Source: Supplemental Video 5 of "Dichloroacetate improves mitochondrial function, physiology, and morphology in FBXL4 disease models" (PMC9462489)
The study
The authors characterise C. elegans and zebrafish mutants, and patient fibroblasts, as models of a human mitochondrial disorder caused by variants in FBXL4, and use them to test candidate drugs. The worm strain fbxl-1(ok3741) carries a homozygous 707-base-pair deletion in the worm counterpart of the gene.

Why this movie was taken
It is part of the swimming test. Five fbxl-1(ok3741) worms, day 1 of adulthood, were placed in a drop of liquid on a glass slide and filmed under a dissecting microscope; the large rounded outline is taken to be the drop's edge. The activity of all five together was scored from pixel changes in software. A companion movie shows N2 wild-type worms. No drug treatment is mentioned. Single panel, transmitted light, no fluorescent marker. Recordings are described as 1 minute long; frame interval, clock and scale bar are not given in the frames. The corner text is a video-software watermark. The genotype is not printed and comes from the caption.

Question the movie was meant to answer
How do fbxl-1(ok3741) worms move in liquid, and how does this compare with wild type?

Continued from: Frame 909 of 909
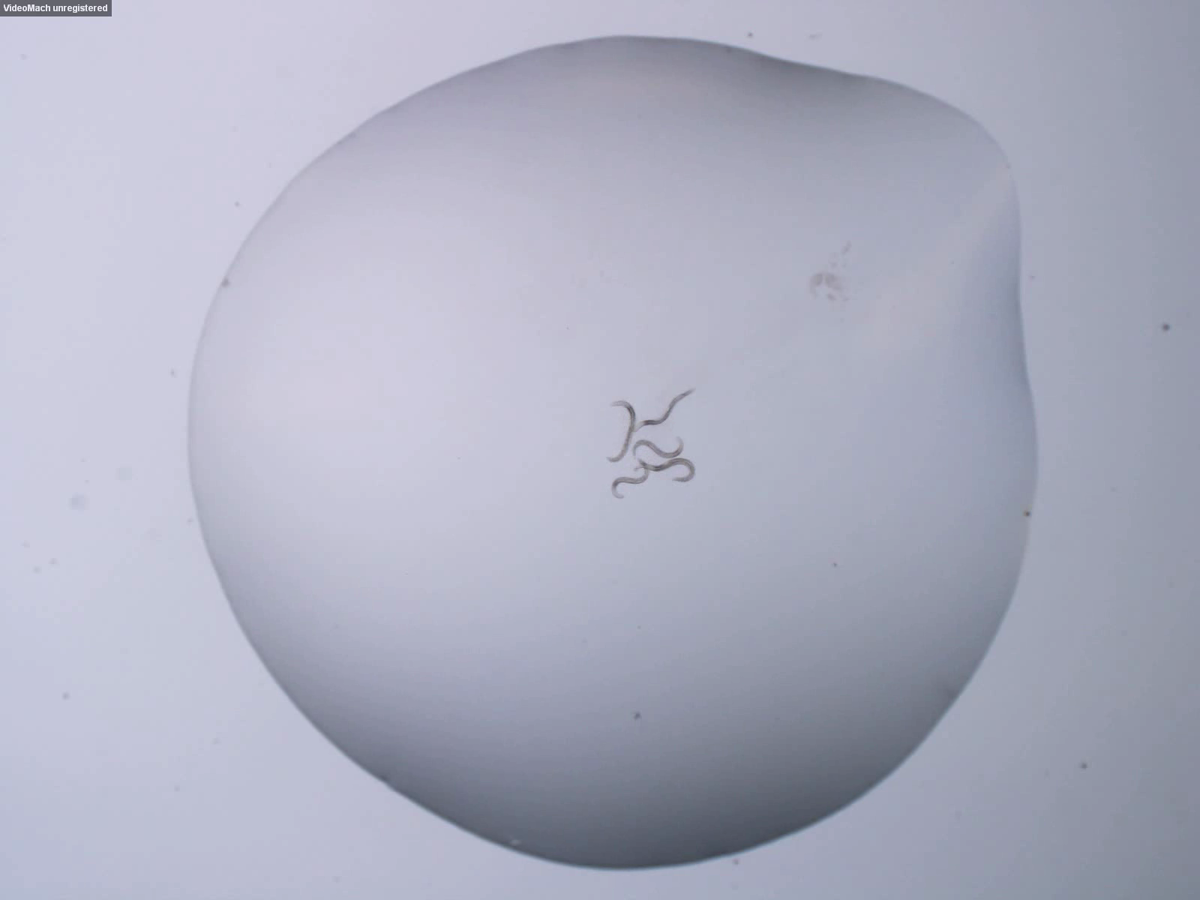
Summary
These fbxl-1(ok3741) adults swim by alternating contraction of dorsal and ventral body-wall muscle: cholinergic neurons excite one side while GABA neurons relax the other. They do so slowly. Mitochondrial ATP helps sustain this cycle, and losing the FBXL4 counterpart probably reduces that supply, though the movie does not measure it. Times assume 909 frames span one minute; on that scale the companion wild-type worms beat at 2 to 2.5 cycles per second.

From 0 to about 40 s most worms stay tangled, with free ends swinging only about every two to four seconds at first (frames 1 and 385). At about 30 s the outer worm comes briefly clear and coils for roughly 0.7 s; from about 33 to 40 s it beats at 1.2 to 1.4 cycles per second (frames 489 to 603) while a neighbour holds a ring for about 1.5 s. At about 42 s the lower worm comes free and stays coiled for about 2.5 s, bends slowly, then coils for another 1.3 s before 51 s. At about 56 s it and a second separated worm coil together, and both release within a second. The upper worm hardly bends for roughly the last eight seconds, and by 60 s five bodies can plausibly be traced (frame 909).

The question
The fbxl-1(ok3741) worms move weakly in liquid compared with wild type in the companion movie. They can make strong C and S bends, so they are not paralysed, but they alternate slowly: the free worm completes only about 0.2 cycle per second (frames 643 to 799), and the outer worm at its quickest reaches about 1.4. Corrected for worm area in view, image change between moments is about 2.5 times greater in wild type. Wild-type worms move about one body length in ten seconds and scatter, whereas the free mutant moves about a quarter of one and the group stays together. Wild-type worms also curl, but their rings reopen within about 0.7 s. Image change in the mutant does not fall steadily over the minute, so low output is present from the start and is not group-wide exhaustion. Limits are one recording per genotype, no scale bar, and tangling, which lowers vigour and hides bodies.

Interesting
1. A free mutant stays coiled for 2.5 s and then 1.3 s, while wild-type coils are brief. One side's contraction may outlast the switch, through delayed motor-neuron alternation or slow muscle relaxation. I am confident of the difference between these two movies, but the long free coils come from one animal. Film single mutant, N2 and fbxl-1-rescued worms at high frame rate, score coil frequency and duration, and image calcium in dorsal and ventral muscle.

2. One worm nearly stops while a neighbour can beat above one cycle per second. Output therefore varies between mutant animals. Early energy failure, low motor drive, or restraint by touch could explain the pause. I am sure of the pause but unsure of its cause. Film isolated worms for longer, test whether a tap restarts bending, and measure muscle ATP with a sensor.

3. The mutants remain together while wild-type worms meet and part. Slow strokes may be too weak to separate them, or the tangle may itself slow them; the free worm's slowness without contact favours a defect in the animal. I am moderately confident. Start both genotypes as single worms and as deliberate clusters, and check whether tangling biases the pixel-change score.

